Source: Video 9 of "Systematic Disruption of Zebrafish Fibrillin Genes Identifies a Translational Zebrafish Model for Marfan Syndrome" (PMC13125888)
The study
The authors use CRISPR/Cas9 to disrupt the three zebrafish fibrillin genes (fbn1, fbn2, fbn3), which encode extracellular matrix proteins, and examine the development and function of the cardiovascular system, looking for a model of Marfan syndrome.

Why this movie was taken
It is the wild-type control for a matching recording of an fbn3 mutant, in a part of the study on endothelial integrity. It is live fluorescence imaging of the heart of a Tg(globin:GFP) wild-type zebrafish at 3 days postfertilization. Green marks erythrocytes (red blood cells), which carry the GFP reporter; the heart wall and vessel walls are not labelled by this reporter. There is a single panel, with no printed clock, scale bar or text. Frame interval, playback speed and scale are not stated. The paper does not label individual structures in this view.

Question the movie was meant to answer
Where are the erythrocytes in and around the heart, and how do they move over time?

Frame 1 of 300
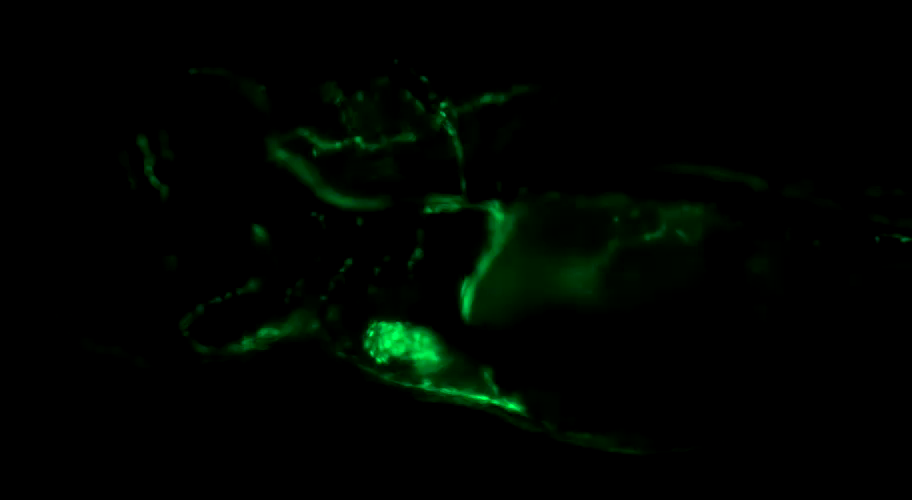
The zebrafish circulation at 3 days is a closed loop driven by a two-chambered heart. Venous blood enters the atrium and passes into the ventricle, whose contraction sends it through the outflow tract and aortic arches to the head and trunk; cardinal veins return it. Globin-driven GFP labels erythrocytes, so the signal shows where blood is, while heart muscle, endothelium and plasma stay dark. Fibrillins form extracellular microfibrils that help support vessel and heart walls. This wild-type fish supplies the baseline against which the fbn3 mutant's flow, and any pooling or leakage, can be judged.

At this moment the heart, ventral between head and yolk, holds a dense mass of erythrocytes, with individual cells resolved at its front and a blurrier rear portion. This may be one chamber, or ventricle and atrium overlapping; one frame cannot settle that or the beat phase. Sparse cells dot narrow paths above the heart, probably aortic arches. A broad vessel behind the eye and the band descending over the yolk are probably the primary head sinus and common cardinal vein. A bright band also lines the ventral margin below the heart; it could be cells or fluorescence of the tissue itself, and only movement would show whether it carries blood. Most labelled cells follow vessel-like tracks, with no obvious haemorrhage, although unlabelled walls leave containment an inference.

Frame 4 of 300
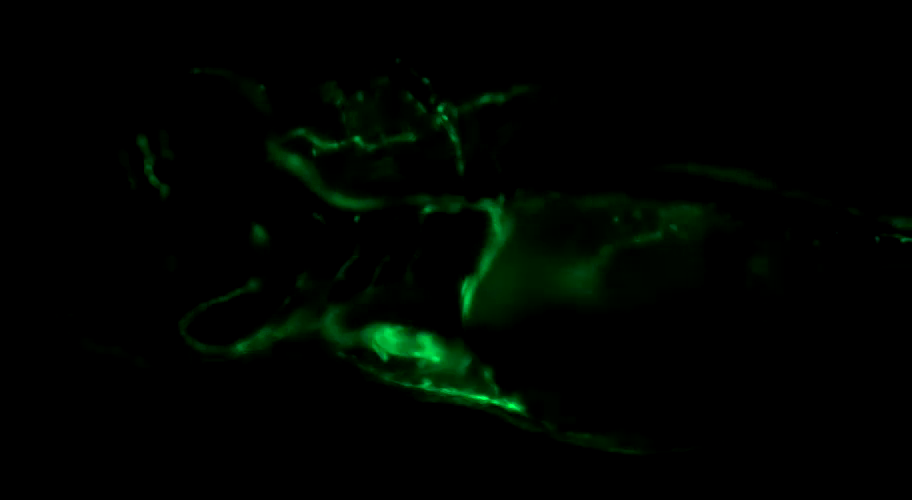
The ventricle goes from nearly full into ejection. Between the heart and the jaw, the previously almost empty path fills with a curved column of erythrocytes, which places the outflow tract at the front of the heart. The front mass is therefore best read as the ventricle, packed with slow-moving cells near end-diastole in the first frame. Its cells now blur into swirls and streaks as contraction accelerates them, and the mass becomes flatter.

The pulse also reaches the arteries: separate cells in the probable aortic arches and the loop around the lower jaw smear into continuous lines, because they travel farther during each exposure. The probable common cardinal vein changes much less, consistent with steadier venous flow.

Faint signal also extends behind the bright mass toward the ventral inflow, probably the atrium refilling as the ventricle ejects, although overlap hides the chamber boundary. The erythrocytes still follow vessel-like paths.

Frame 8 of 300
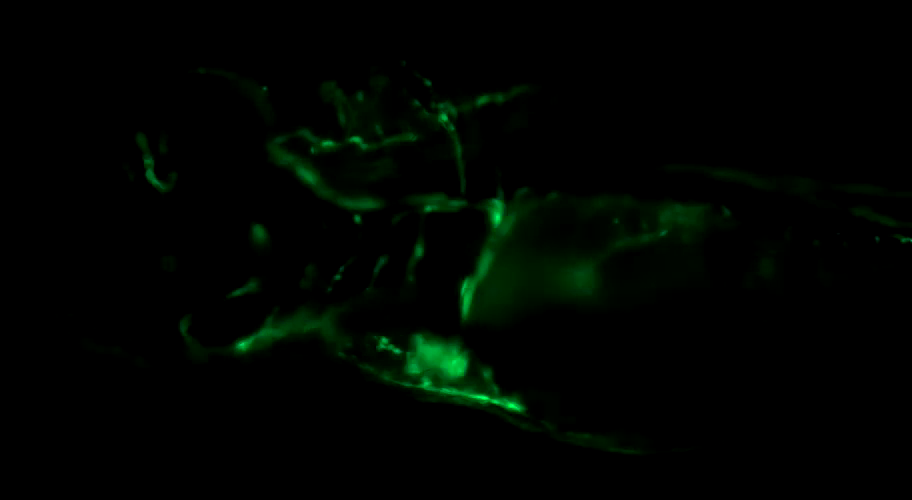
The ventricle completes ejection while the atrium fills behind it. The erythrocyte mass at the front of the heart narrows to a streak pointing toward the outflow tract. It then shrinks to a short cluster of sharply resolved cells, the small residue left near end-systole, now barely moving. The rear mass grows and brightens over the same interval, supporting its earlier reading as the atrium. The abrupt step between the two populations probably marks the atrioventricular canal, closed during ejection, though neither wall nor valve is labelled.

The pulse then decays through the arteries. The outflow column fades, the jaw loop breaks into separate segments, and streaks in the front arch resolve into individual cells as they slow. In the rearmost visible arch, a denser group appears to advance dorsally, as expected for blood heading toward the dorsal aorta.

The probable common cardinal vein stays filled throughout, consistent with continued venous supply to the atrium.

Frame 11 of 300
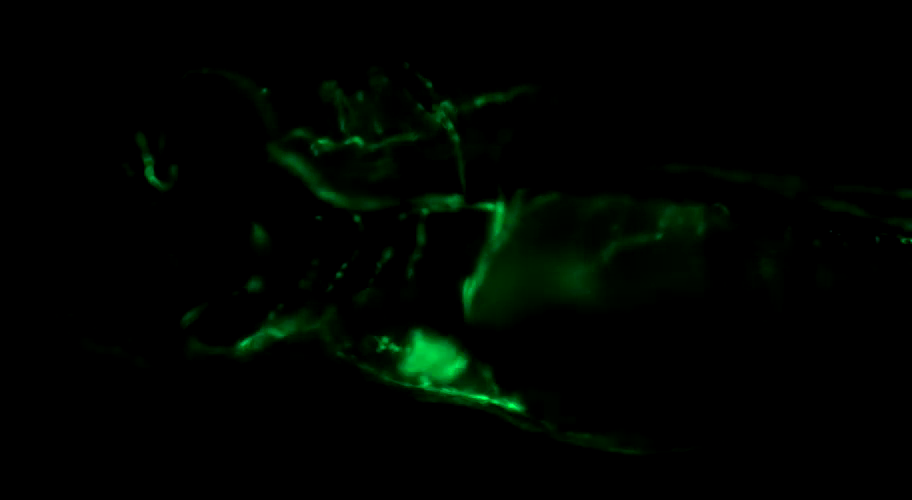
The heart is in the brief pause between ventricular ejection and refilling. The few erythrocytes left in the ventricle keep almost the same cluster and stay sharply resolved, so almost nothing is entering or leaving that chamber.

The atrium, by contrast, becomes brighter and more evenly packed. Its front edge bulges slightly toward the ventricle while its upper rear corner draws in. Continued venous filling explains the greater density, and the change in outline may be the first sign of atrial contraction. Because the cells have not yet crossed into the ventricle, the atrioventricular valve is probably still closed or only about to open.

With no new ejection, flow in the arches coasts down: cells in the front arches barely shift, while the denser group in the rearmost arch creeps dorsally and spreads out. The outflow column and jaw loop stay dim and patchy. The probable common cardinal vein still holds a column of cells, but its lower end, nearest the heart, dims by about a fifth as the atrium reaches its fullest, so the venous supply is not entirely free of the heartbeat.

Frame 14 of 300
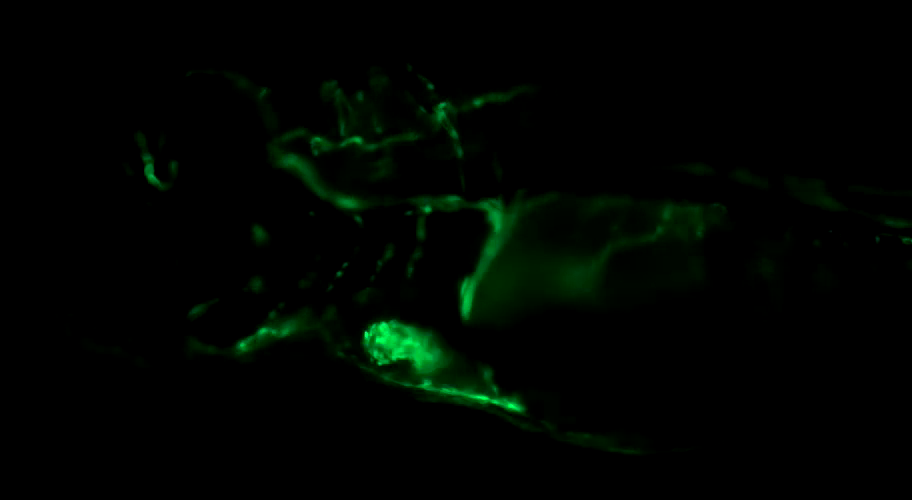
The atrium contracts and loads the ventricle, ending the pause. Erythrocytes first enter the ventricle as a smooth blur, because they move fast during each exposure, while the atrial mass shortens from the rear and crowds toward the probable atrioventricular canal. The ventricle then rounds out into a dense mass of resolved cells, and the atrium keeps only a dim, shrinking remainder. The transfer is quick and one-way, so the atrioventricular valve has opened. It also supports the earlier reading that the atrium's changing outline was the onset of its contraction.

The outflow column stays dim and the cells in the arches barely move, so the ventricle is filling without ejecting. The lower end of the probable common cardinal vein brightens again in step with the atrial transfer, as cells gather there. Its upstream cells keep advancing toward the heart, so atrial contraction does not visibly halt venous return; the refilling near the heart may reflect a brief change in inflow or in the shape of the vein beside the moving atrium.

The ventricle again resembles its end-diastolic state in the first frame, suggesting one beat takes roughly 13 frames.

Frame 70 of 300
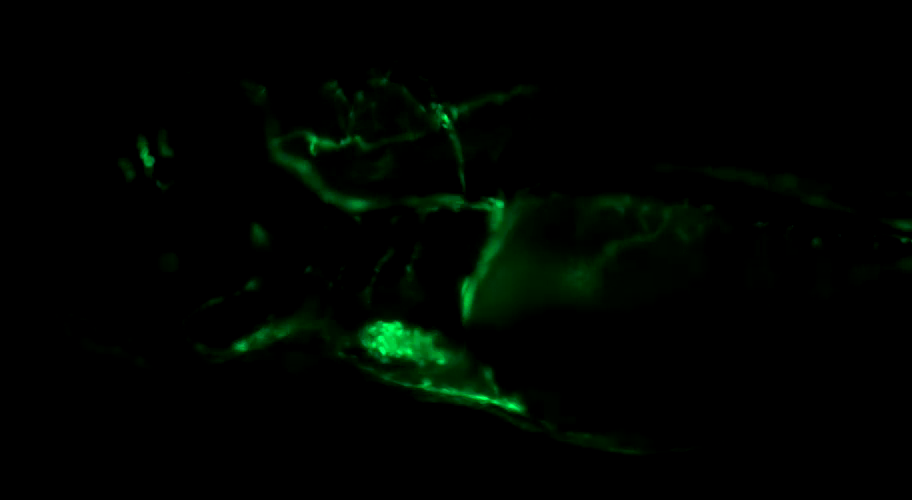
The heart has completed about four more beats and is again near end-diastole, in a steady rhythm. The ventricle holds a dense mass of resolved erythrocytes, while cells remaining toward the atrium form a shorter, dimmer tail. The latest beat repeats the earlier order: rapid ejection through the outflow tract, a small ventricular residue while the atrium fills, then an abrupt atrial transfer. The return to a similar filling phase fits a period of 13 to 14 frames, slightly refining the earlier estimate.

The arches carry fewer bright cells than at the same phase before, and the dense group in the rearmost arch is gone. Erythrocytes probably enter these narrow vessels unevenly from beat to beat, so this need not mean weaker flow.

The probable common cardinal vein remains well filled, with cells streaming toward the heart. The band along the ventral margin, by contrast, keeps the same pattern of bright spots through all these beats, so it carries no visible flow and is probably stationary cells or tissue autofluorescence rather than a venous path. No growing pool appears outside the vessel-like paths, supporting the baseline of stable circulation without obvious bleeding, although this reporter would miss plasma leakage.

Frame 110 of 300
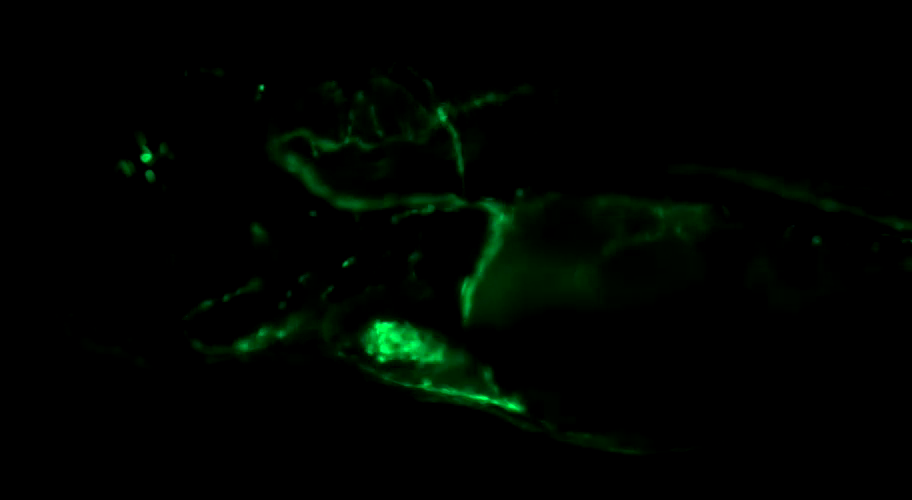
The wild-type heart keeps its rhythm, with the return to a filled ventricle fitting about three more beats of 13 to 14 frames. The ventricle again holds a compact mass of resolved erythrocytes much like before, and the latest beat left only a short line of cells near end-systole, so the chamber still empties most of its labelled blood and shows no sign of retaining more.

That beat also strengthens the arch reading. During ejection, several parallel arches light up together as streaks, showing that they are perfused even though they now hold only scattered cells. A thin file of cells then lies just beneath the primary head sinus, probably where the arches drain into the lateral dorsal aorta. Between ejections, one bright cell in a front arch hardly moves, so arterial flow nearly stalls.

The probable common cardinal vein stays filled and keeps flowing toward the heart, the ventral band is unchanged, and no labelled cells accumulate outside vessel-like paths.

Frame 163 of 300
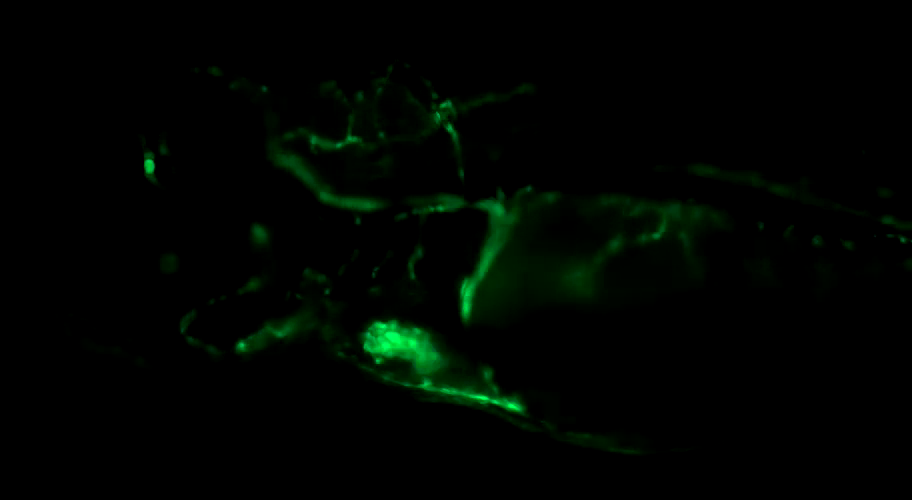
The wild-type heart keeps its steady rhythm and sits slightly earlier in its cycle than before. The atrium is finishing its contraction, and the ventricle is nearly loaded, with a blurred tail of erythrocytes still coming in behind the resolved ones. About four more beats have passed, and the latest lasted close to 14 frames. It again left only a few ventricular cells after ejection, so neither filling nor emptying has visibly declined.

The arches show how unevenly erythrocytes are shared between beats. Ejection drew long streaks through two rear arches, and the rearmost now holds a curved file of cells that has barely moved since flow slowed, where there were only scattered cells before. A faint thread runs from it to the file beneath the primary head sinus, which strengthens the reading that this arch drains into the lateral dorsal aorta.

The primary head sinus and probable common cardinal vein stay filled, and no labelled cells collect outside vessel-like tracks.

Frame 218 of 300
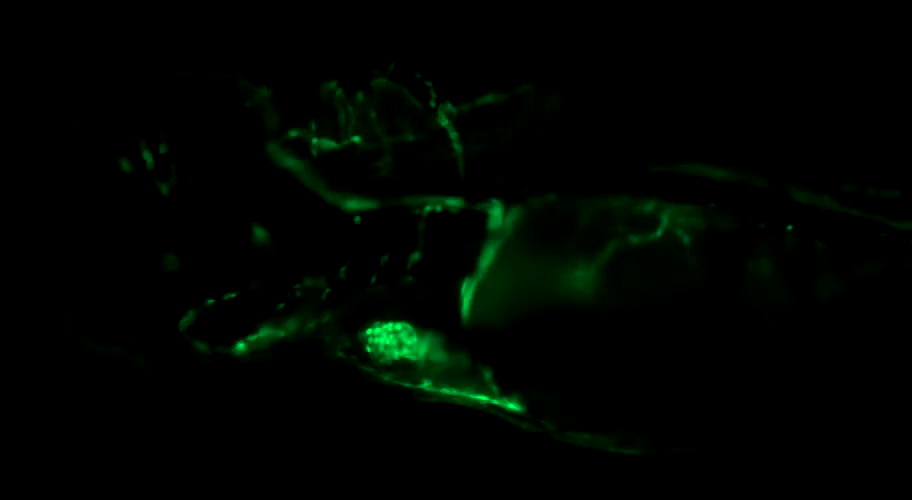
The wild-type heart has completed about four more beats and rests at end-diastole, slightly later in its cycle than before. The ventricle is packed with sharply resolved, evenly crowded erythrocytes that have nearly stopped, while the atrium keeps only a dim tail. Four beats between the upstrokes of ventricular filling put the period at 13.5 frames, so the rhythm has not visibly drifted.

The latest beat shows how closely the chambers alternate. The atrium starts refilling while the ventricle is still ejecting, and its brightest cells lie at the rear, toward the venous inflow. Ventricular shortening may help draw this blood in, as described in other hearts, but venous pressure alone could also explain it.

In the rearmost arch, the ejection streak lengthens dorsally into a thread that meets the file beneath the primary head sinus, then breaks into slow single cells. This further supports drainage into the lateral dorsal aorta. The veins stay filled, and no labelled cells pool outside the vessel-like paths.

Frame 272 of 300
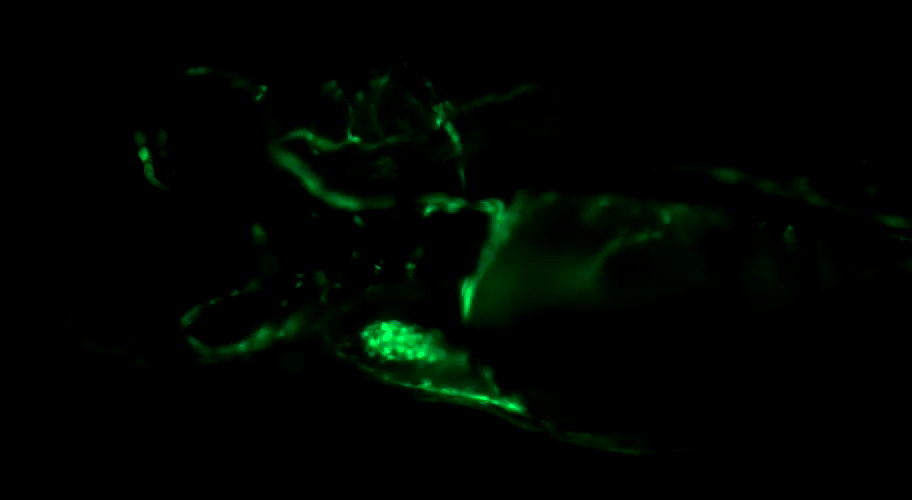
The wild-type heart has completed about four more beats and is again late in filling, with crowded, resolved erythrocytes in the ventricle and a short tail still arriving from the atrium. The period stays near 13 to 14 frames, and the ventricle still empties to a few cells each beat.

Arterial flow outlasts ejection: when only a few nearly still cells remain in the ventricle, the outflow path and jaw loop still hold a blurred column and the rear arch still shows a streak, which soon breaks into separate cells. Inertia is negligible at this scale, so the "coasting" described earlier is probably elastic recoil of the outflow tract and arteries. Fibrillin microfibrils could support such recoil, though this movie does not test that.

In a small vessel at the front of the head, a few bright cells shift only slightly over a whole beat, so flow is slow there. The veins stay filled, and no expanding pool of erythrocytes suggests bleeding.

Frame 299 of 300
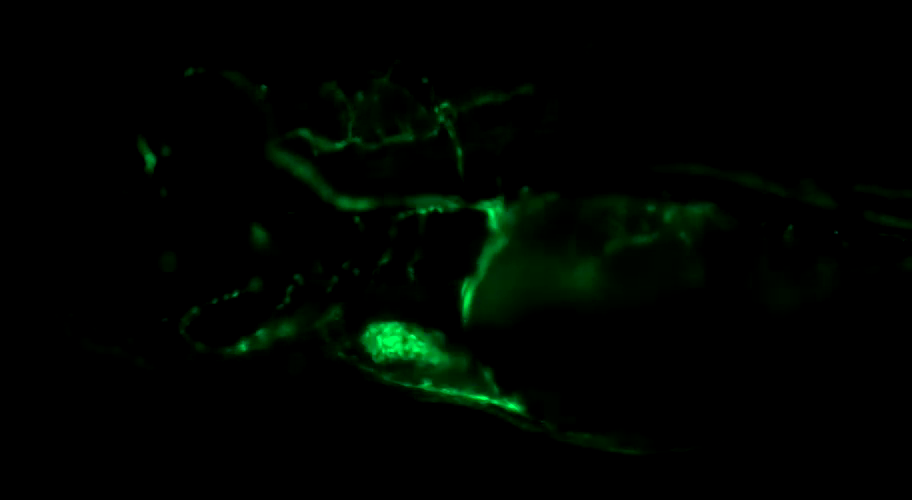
The wild-type heart completes two more beats and ends late in filling, its erythrocytes still slightly smeared as the last atrial blood settles in. Two beats in 27 frames keeps the period near 13.5, so the rhythm has held to the end of the recording.

Most atrial transfer spans only about two of the nine distinct images in each beat (every third frame of the file repeats the one before): the atrium is still packed beside a small ventricular residue, then the ventricle is full. A dim curved column stays in the outflow tract during this filling, with no visible flow back into the ventricle. The outflow valve region is therefore probably holding ejected blood, although the valve itself is unlabelled.

The ejection pulse climbs the two rearmost arches together, and both meet the file beneath the primary head sinus, extending the earlier case for drainage into the lateral dorsal aorta. The primary head sinus and probable common cardinal vein stay filled, the ventral band is still unchanged, and no pool of erythrocytes grows outside vessel-like tracks. This is the baseline for the fbn3 mutant, though plasma leakage would remain invisible.

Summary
The wild-type heart works as two chambers in series, one loading the other. The atrium collects venous erythrocytes and contracts to fill the ventricle, which then ejects them through the outflow tract to the jaw loop and probable aortic arches. The first beat shows the full sequence: a filled ventricle (frame 1), ejection (frame 4), near-emptying as the atrium fills (frame 8), a pause with few ventricular cells beside a packed atrium (frame 11), and rapid atrial transfer (frame 14). The ventricle fills 22 times between frames 14 and 298, 13.5 frames apart, with no visible drift. Every third frame of the file repeats the one before, so each beat is sampled by nine distinct images: filling takes about two of them and emptying about four. The ventricle returns to similar filled states at frames 70, 218 and 299. Arch flow surges with ejection and almost stops between beats, while cells in the probable common cardinal vein move toward the heart at a pace that varies only about 1.5-fold through the beat. Heart rate in beats per minute and flow speed cannot be calculated without the frame interval and scale.

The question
Partly answered. Erythrocytes occupy the ventricle and atrium alternately, the outflow tract, the jaw loop, probable aortic arches, head vessels and the veins behind the eye and over the yolk. They move in pulses from atrium to ventricle to arteries, most clearly in frames 1–14, and this rhythm persists to frame 299. The bright band along the ventral margin below the heart never changes its pattern, so it carries no visible flow; whether it is stationary cells or tissue autofluorescence cannot be told here. No labelled cells visibly accumulate outside vessel-like tracks, which is consistent with intact vessels. Containment remains an inference because walls, endothelium and plasma are unlabelled, so plasma leakage would be missed, and stationary cells in the ventral band cannot be excluded. Vessel names come from anatomy, chambers overlap, and this control alone cannot show what fbn3 loss changes.

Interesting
1. Ventricular filling appears to depend mostly on atrial contraction: few cells enter during the pause (frame 11), then nearly all of the rise in ventricular signal comes within two distinct images. This matches other work in zebrafish larvae, where atrial contraction is described as the main determinant of ventricular filling (PMC8771564). Confidence is moderate, since plasma is invisible. Test with a plasma tracer and a labelled myocardium, or by silencing the atrium optogenetically.

2. Arterial flow outlasts ejection: the outflow column and rear-arch streak persist when the ventricle is nearly empty (around frame 265), and rear-arch cells keep creeping dorsally with steadily shrinking steps until the ventricle refills. The outflow tract and arteries may store blood elastically, the role assigned to the zebrafish bulbus arteriosus (PMC8875079). Confidence is high for the delay and low for the mechanism. Test by measuring wall diameter and cell speed together at high frame rate in wild-type and fbn3 mutants.

3. The arches receive erythrocytes unevenly from beat to beat (compare frames 11, 70 and 218). Splitting at branch points could explain this, as in other microvessels. Confidence is high for varying cell numbers and low for the cause, as focal depth may contribute. Test with volumetric imaging of cells and plasma.

